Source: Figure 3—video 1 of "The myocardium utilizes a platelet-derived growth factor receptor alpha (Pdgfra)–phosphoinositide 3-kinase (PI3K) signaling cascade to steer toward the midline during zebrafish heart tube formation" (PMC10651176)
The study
The authors film myocardial cells, which are specified on both sides of the embryo, during early heart tube assembly in live zebrafish embryos, and test what PI3K signalling does in their movement, using inhibitors such as LY294002.

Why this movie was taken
It is the control for the inhibitor movies. The Tg(myl7:egfp) embryo was given only the solvent, DMSO (0.1%), from bud stage. Green is eGFP in myocardial cells. Panel A: eGFP alone. Panel B: tracks of selected cells (white lines), which lengthen as the movie runs. Panel C: eGFP and tracks overlaid. Tracked cells were chosen from the two most medial columns of myocardial cells on each side. Each image is a 3D reconstruction of confocal slices, taken every 4 min 32 s for about 2.5 h from the 14-somite stage; the printed clock (h:min:s) runs from 00:04:31 to 02:33:45. The view is probably dorsal with anterior up, as in related figures, but this is not stated for the movie. No scale bar is shown.

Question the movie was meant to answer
How do myocardial cells on each side of a control embryo move over this period, in which directions, and how does the arrangement of the tissue change, if at all?

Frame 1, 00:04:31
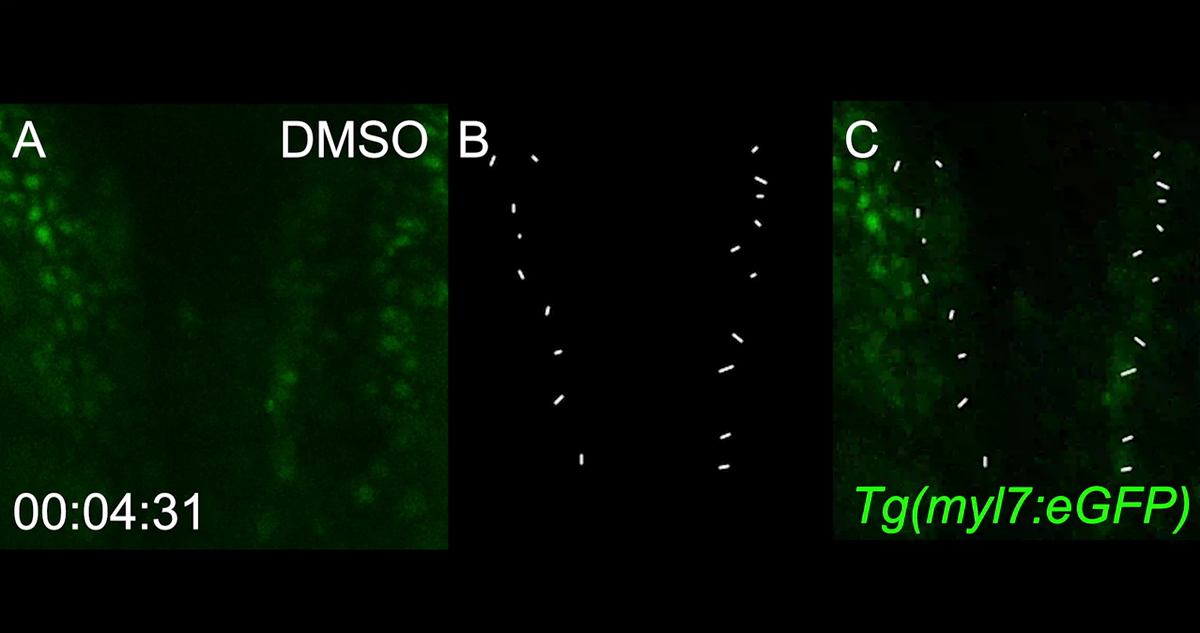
The zebrafish heart begins as two sheets of myocardial cells, one in the lateral plate mesoderm on each side of the embryo. From other work, these sheets move as connected epithelia toward the midline, over endoderm and through a fibronectin-containing matrix, with endocardial precursors nearby. They then fuse into a ring around the endocardial cells, and the ring later extends into the heart tube. PI3K, which makes the membrane lipid PIP3 and often helps orient migrating cells, is the pathway under study. This embryo received only DMSO, so it sets the normal speed and direction of movement.

At about the 14-somite stage, the myocardium is still two separate populations flanking a broad midline almost free of myl7:eGFP. The reporter shows that these cells have already begun cardiac differentiation while still apart. It is weak and uneven, probably because eGFP is still accumulating, though cell depth may also contribute. The tracked medial cells lie closer across the midline at one end of the field, posterior if anterior is up, so the sheets are not parallel. Each track covers about one interval, and their mixed orientations are too short to establish a shared direction.

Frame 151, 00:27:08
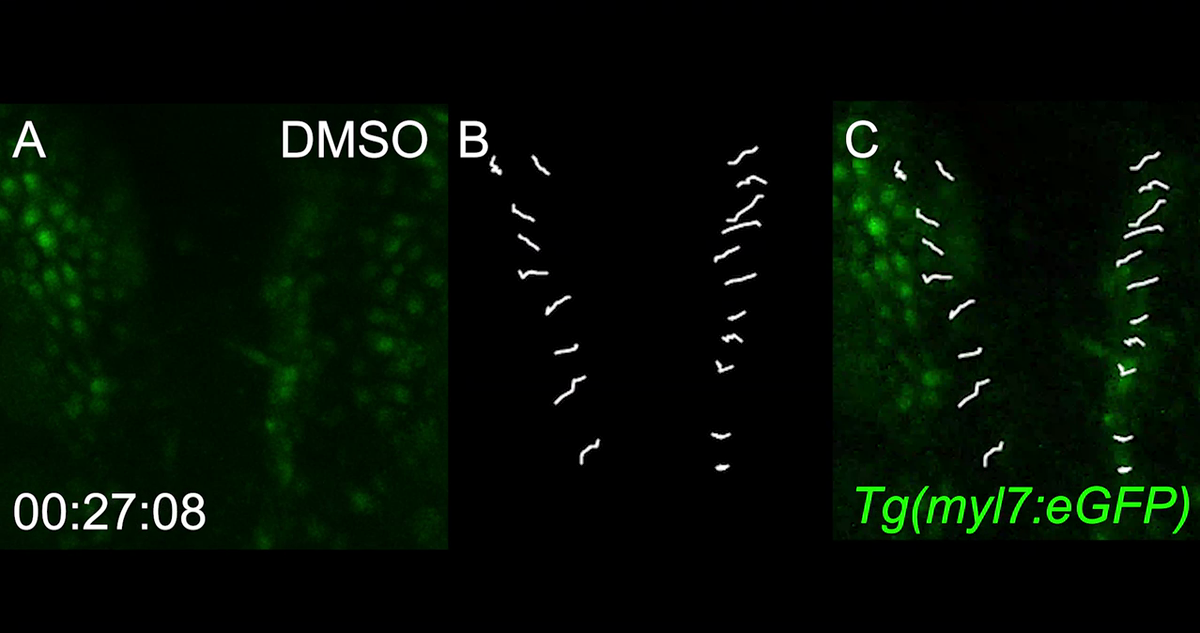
Both myocardial sheets are now converging on the midline. In the first interval the tracked cells pointed in mixed directions, and several tracks then bend, so the early headings were probably jitter or brief reorientation. Since then most cells have gained ground medially, and the tracked gap has already shrunk by roughly 15–20%. Neighbours largely keep their order, as expected if junctions carry them as one epithelium rather than as independent migrators.

The movement is not uniform. Anterior cells (if anterior is up) on both sides drift medially and posteriorly, while posterior cells on the left move medially and anteriorly. The most posterior cells on the right lag, gaining medially less than half as much as the more anterior right cells. The sheets therefore probably change shape as well as approach each other, though they remain well separated.

A faint, elongated eGFP-positive object crosses from the midline to the right sheet, against the myocardial flow. It is probably a separate motile cell, but its identity is unresolved.

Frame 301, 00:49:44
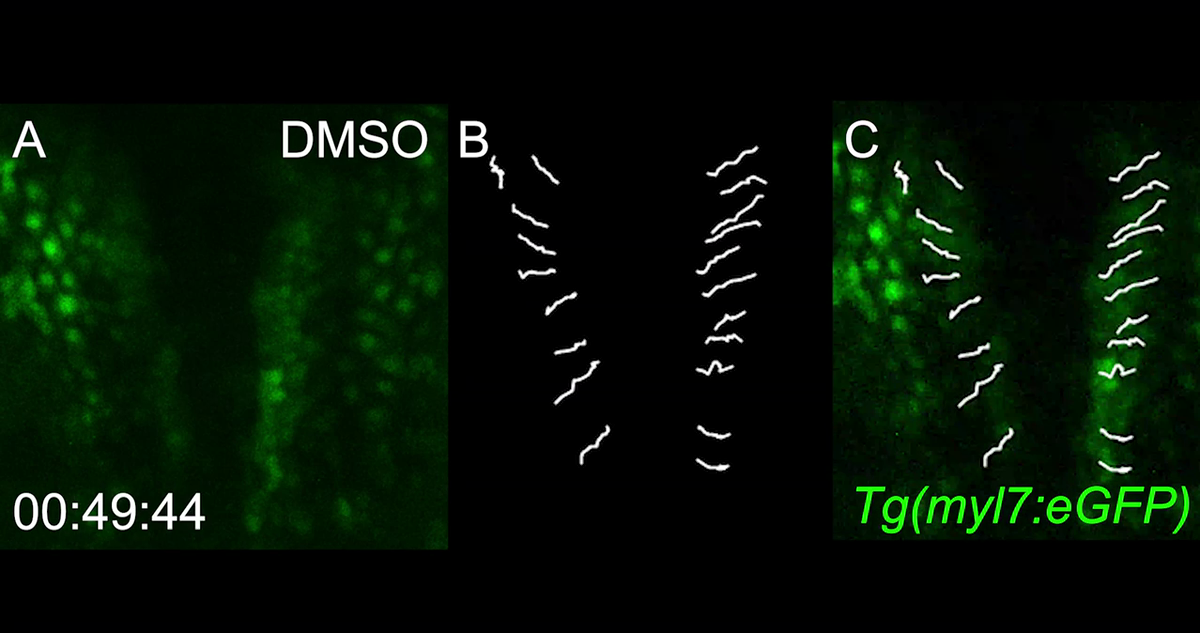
Both sheets keep converging, and medial movement now involves essentially the whole length of the tracked myocardium. The most posterior right cells, which had lagged, now keep pace with the rest of their side, moving medially and slightly anteriorly. Anterior cells still move medially with a posterior component, except the outermost anterior left cell, which heads mainly posteriorly. The midline gap between tracked cells has narrowed by a further fifth or so, but the sheets have not met.

Right-side tracks lengthen more than left-side ones. This may be a real left-right difference, but slight embryo drift would also speed one side and slow the other. Neighbours still keep their order, consistent with a cohesive epithelium.

The right medial band brightens, and a faint eGFP-positive band emerges along the posterior left edge, where tracked cells had been barely visible. Reporter accumulation during differentiation probably explains this, though movement in depth could contribute. The elongated object reaching the right sheet is no longer distinguishable after about 36 min; whether it merged, retracted or left the view is unclear.

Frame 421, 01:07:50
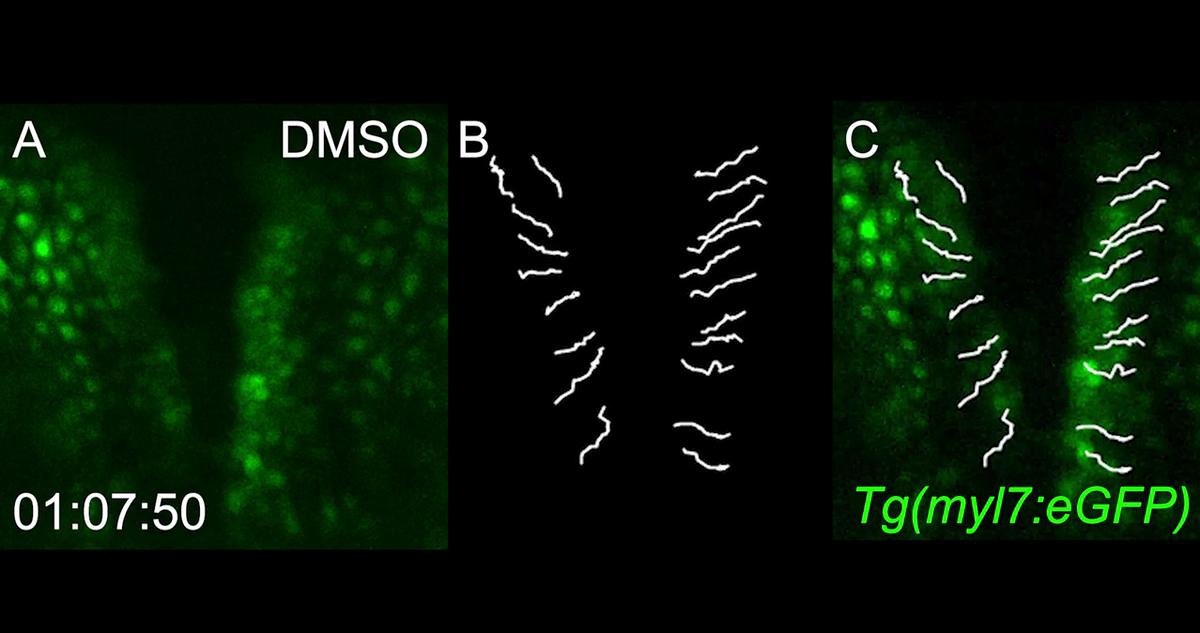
Both myocardial sheets are still converging, and the left one is also compacting along the embryo's axis. The distance between tracked cells across the midline falls by a further 10–20% at most levels, a measure unaffected by embryo drift. On the left, anterior cells move posteriorly and posterior cells anteriorly, so the tracked column shortens by about a tenth. The right column shortens only slightly. The order of neighbours is largely kept, so cohesive reshaping probably continues.

The left-right difference has grown: right cells advance steadily toward the midline, while left cells gain little, and the most posterior left cell turns anteriorly and slightly laterally. A bright cell farther out on the left also shifts a little laterally, which favours leftward drift as part of the explanation.

eGFP now marks a faint, nearly continuous medial edge on the left, and the right band is brighter, probably as differentiating cells accumulate reporter. The sheets have not touched.

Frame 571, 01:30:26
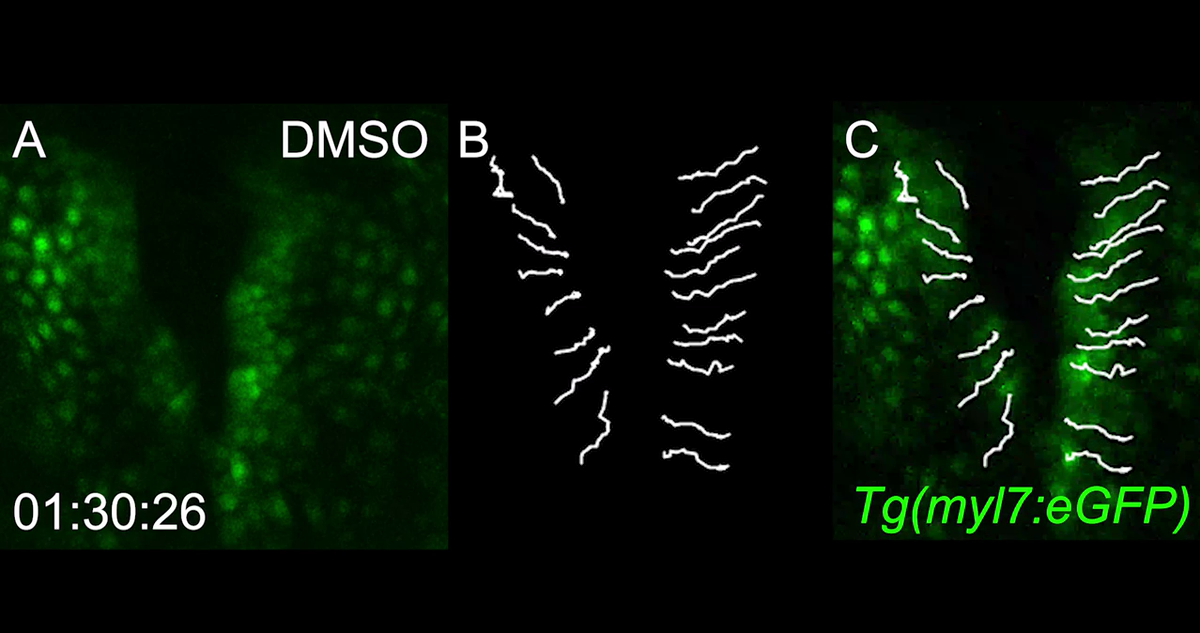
The two myocardial sheets keep converging, but in this view the right one now does nearly all the approaching. Right cells gain ground at almost every level, with the anterior ones heading more directly medially, whereas most left tracks barely lengthen. The distance between tracked cells across the midline still falls by roughly 15%, and by more posteriorly, so the approach is real even if leftward drift hides left-side movement. Left lateral cells that also stay nearly still are compatible with drift, but cannot rule out a true left-side slowdown.

The most posterior left cell continues anteriorly, shortening the left column further. The right column does not shorten, so axial compaction is clear only on the left. Neighbours keep their order, as expected of a cohesive sheet; the outermost anterior left cell wavers back and forth with little net gain.

eGFP strengthens in the posterior left medial edge, probably through continued reporter accumulation. The sheets remain separate, with their narrowest gap posteriorly, if anterior is up.

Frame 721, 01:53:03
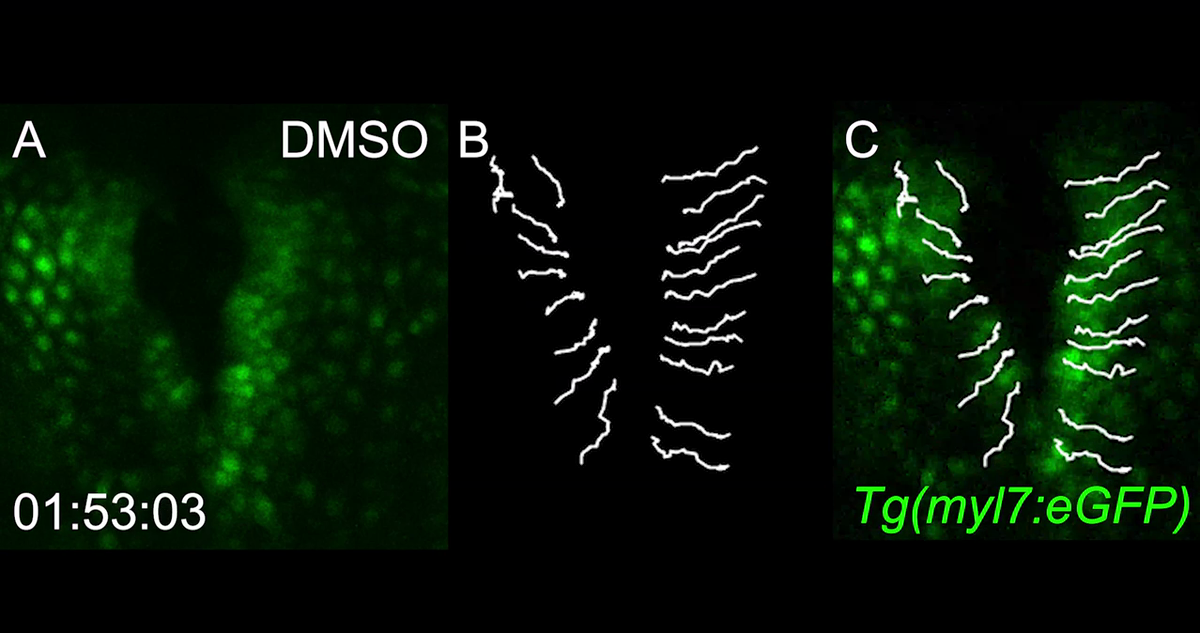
The two sheets are moving from side-by-side approach toward enclosing a central space, as opposing movements along the embryo's axis now act on both sides. The posterior right cells, which had mainly gone medially, swing anteriorly as they advance, so the right column now shortens by 5–7%; compaction is no longer clear only on the left. The most posterior left cell also moves anteriorly and turns medially, and the gap there closes by a quarter to a third.

Meanwhile, the outermost anterior left cell moves posteriorly. Lateral cells shift posteriorly too, mostly late in the interval and more on the left, but on both sides, so part of this posterior component may be drift of the embryo. The posterior tracked cells move the opposite way, and the columns shorten, which drift cannot produce.

Mid-level cells gain much less ground, while the most anterior right cell still advances medially. The eGFP-negative midline is therefore becoming a rounded pocket, narrowing posteriorly. This is probably an early step toward the cardiac ring, with coordinated neighbour movements bending the epithelia, but fusion is not clear at either end.

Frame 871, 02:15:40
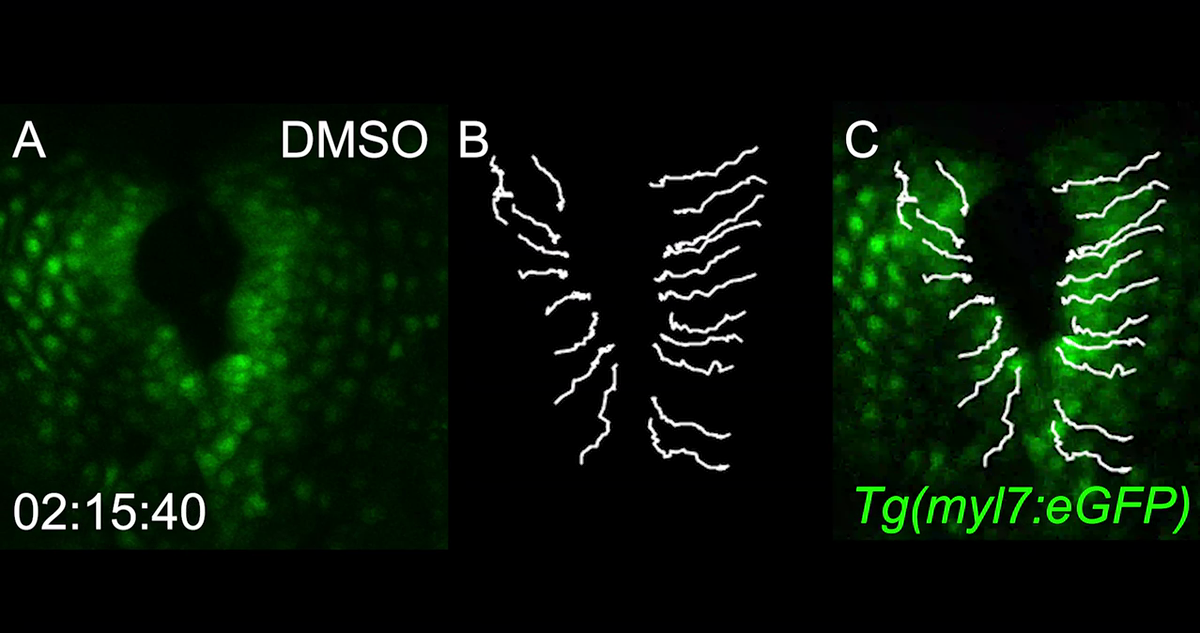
The two sheets now appear to be joining posteriorly (if anterior is up) and closing in anteriorly, leaving a horseshoe around the pocket. From about 02:02, eGFP-positive tissue is nearly continuous below a pointed posterior margin. Close apposition cannot be distinguished from true junctional fusion here. At the front, the mouth of the pocket narrows to about half its width as faint eGFP-positive tissue extends inward from both sides, but no clear bridge has formed there.

The movement has become mainly angular. Posterior right cells swing anteriorly with a small medial gain, and the most posterior left cell keeps moving anteriorly. The most anterior right cell still advances medially, and the outermost anterior left cell moves posteriorly and medially. Mid-level cells hardly advance, so the body of the pocket keeps its width while its ends draw in.

In other zebrafish work, fusion also begins posteriorly, and the angular turn toward midline endocardial precursors is impaired when endocardium is missing (PMC10560569). Endocardial precursors probably occupy this pocket but are unlabelled here. Neighbours keep their order, which fits bending of connected epithelia.

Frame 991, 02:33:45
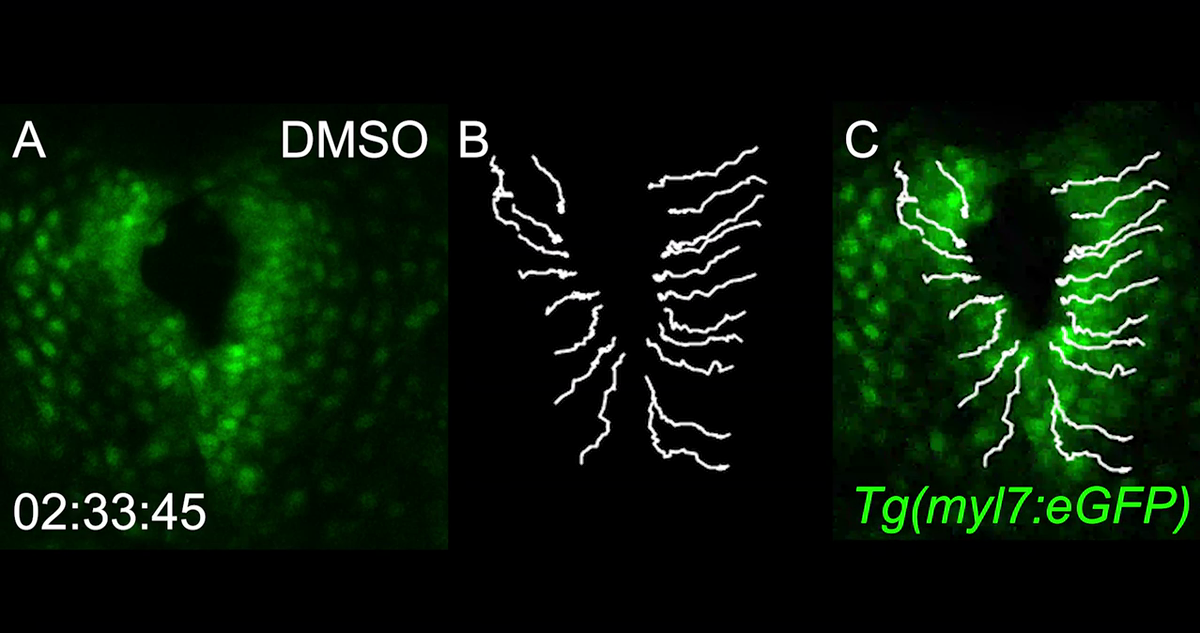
The myocardial sheets are closing the pocket from both ends. The posterior margin of the eGFP-negative space moves anteriorly (if anterior is up) as eGFP-positive cells form a denser bridge below it. The two most posterior right cells and the most posterior left cell swing anteriorly. Lateral tissue on both sides also shifts anteriorly, so drift adds a little, but the pocket margin moves further than that. Tracks on opposite sides come very close, as expected if the seam lengthens by apposition; true junctional fusion remains unproven.

At the front, individual eGFP-positive cells now lie near the midline, and faint signal spans it from about 02:20. By the end this signal is clearly above that of the pocket but less than half as bright as the posterior bridge. It is probably the start of anterior closure, as other zebrafish work sees anterior contact follow posterior contact (PMC5374395), but overlap in depth cannot be excluded.

Mid-level left cells advance medially again while right cells do so little, so the earlier left-side slowdown was not permanent. At the last time point, anterior left tissue bulges into the pocket; this could be a cell pushing inward or tissue entering view from another depth.

Across the movie, the tracked gap falls by about half anteriorly and by over 80% posteriorly. Medial convergence gives way to angular movement, turning two sheets into a horseshoe whose open end is nearly shut, with cell order largely preserved.

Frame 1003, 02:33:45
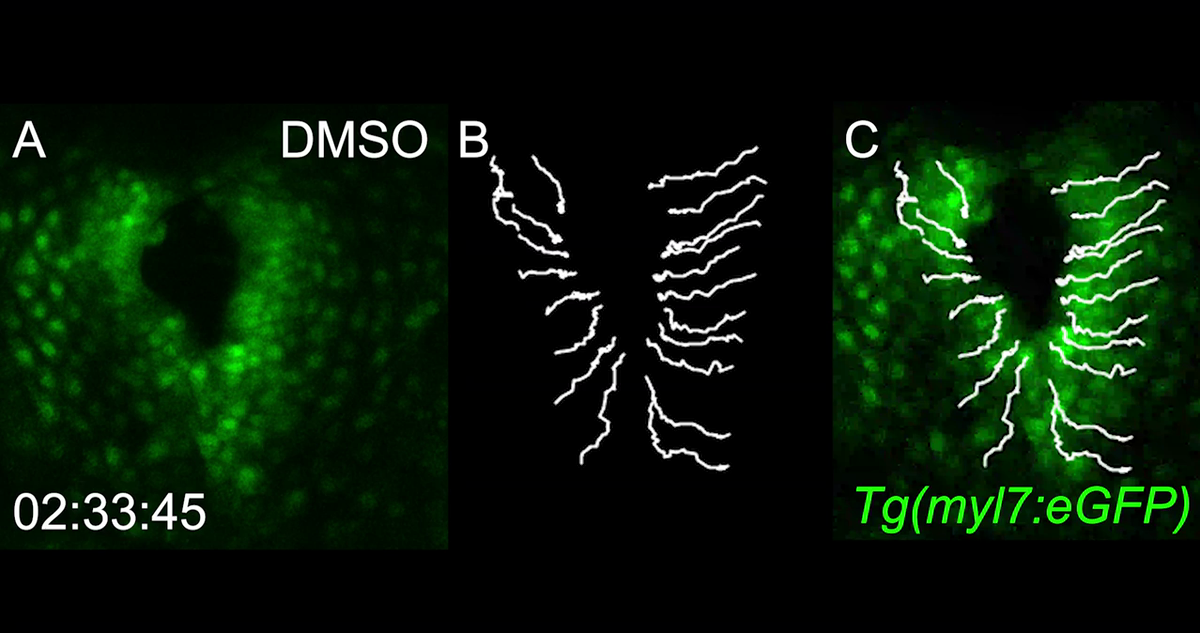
The myocardium cannot be read any further here: the clock stays at 02:33:45 and neither the cells nor the tracks change, so this is a held final image. The stillness is not a pause in migration, and it cannot show whether the anterior left bulge persists or whether the faint anterior bridge consolidates into a closed ring.

The completed tracks do preserve the sequence of cell behaviour. Posterior right cells first travel mainly medially and then hook anteriorly, while the most posterior left cell follows a largely anterior path. Anterior cells on both sides travel medially and posteriorly, more steeply on the left. Paths that curve toward a shared pocket, with neighbours mostly in order, fit connected epithelia bending around it better than independent wandering. Tracks alone cannot separate active crawling from being pulled by neighbours or underlying tissue, and a control movie cannot show which of these steps needs PI3K.

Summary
Myocardial cells form as two lateral sheets that must meet at the midline to build the heart tube. From other work, these sheets move as connected epithelia over endoderm and matrix. Here, in a DMSO control, the sheets start widely separated (00:04:31), with short tracks of mixed heading. By 00:27–00:50 most tracked cells move medially, anterior ones also posteriorly (if anterior is up). Between 01:08 and 01:30 the midline gap keeps narrowing, mostly through right-side movement, while the left column shortens along the embryo's axis. From about 01:53 movement becomes angular: posterior cells swing anteriorly while the outermost anterior left cell moves posteriorly. By 02:15:40 the sheets are closely apposed posteriorly, making a horseshoe around an eGFP-negative pocket whose anterior mouth has halved in width. By 02:33:45 the posterior bridge is denser, and a faint eGFP-positive bridge spans the front. Neighbours largely keep their order, as expected of cohesive sheets. The reporter brightens along the medial edges, probably as differentiation continues.

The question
Control myocardial cells move mainly medially at first, then add an angular component that converts two separate sheets into a horseshoe whose open end is nearly shut. Frames at 00:49:44 and 01:30:26 show the medial phase; 02:15:40 and 02:33:45 show hooked posterior tracks, posterior joining and then faint anterior closure. Tracked cells lose about half of their midline separation anteriorly, 60–70% at mid level and over 80% posteriorly. The movie answers direction and rearrangement clearly for this embryo. It answers speed and left-right differences only partly, because there is no scale bar, drift is possible and only selected medial cells are tracked. It does not prove junctional fusion at either end, show a finished ring or reveal what PI3K does.

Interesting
1. The right sheet supplies most of the visible approach around 01:30, while the left compacts earlier along the axis. Lateral cells show the same asymmetry: right ones move medially throughout, while left ones first shift laterally and later return. This could be a real left-right difference, but drift is a strong alternative; low confidence. Test: track against notochord or endoderm landmarks in many embryos, including ones with disrupted Nodal laterality.

2. Mid-level right cells slow from about 01:30 and most nearly stop after 01:53, while posterior cells keep swinging. The body of the pocket therefore keeps its width until about 02:20 as its ends close. Endocardial precursors may occupy the pocket and limit or redirect the myocardium; angular movement is impaired in mutants that lack endocardium (PMC10560569). The slowdown is fairly certain, its cause is not. Test: co-image an endocardial reporter, and film *cloche* (*npas4l*) mutants in the same way.

3. Left lateral cells are bright from the start, and a diffuse anterior left edge is already visible, whereas the posterior left medial edge emerges only from about 00:30–00:50. Reporter onset may differ across the sheet, or medial cells may begin deeper; low to moderate confidence. Test: ratio eGFP to a ubiquitous nuclear marker in full-depth stacks, with *myl7* in situ hybridisation.

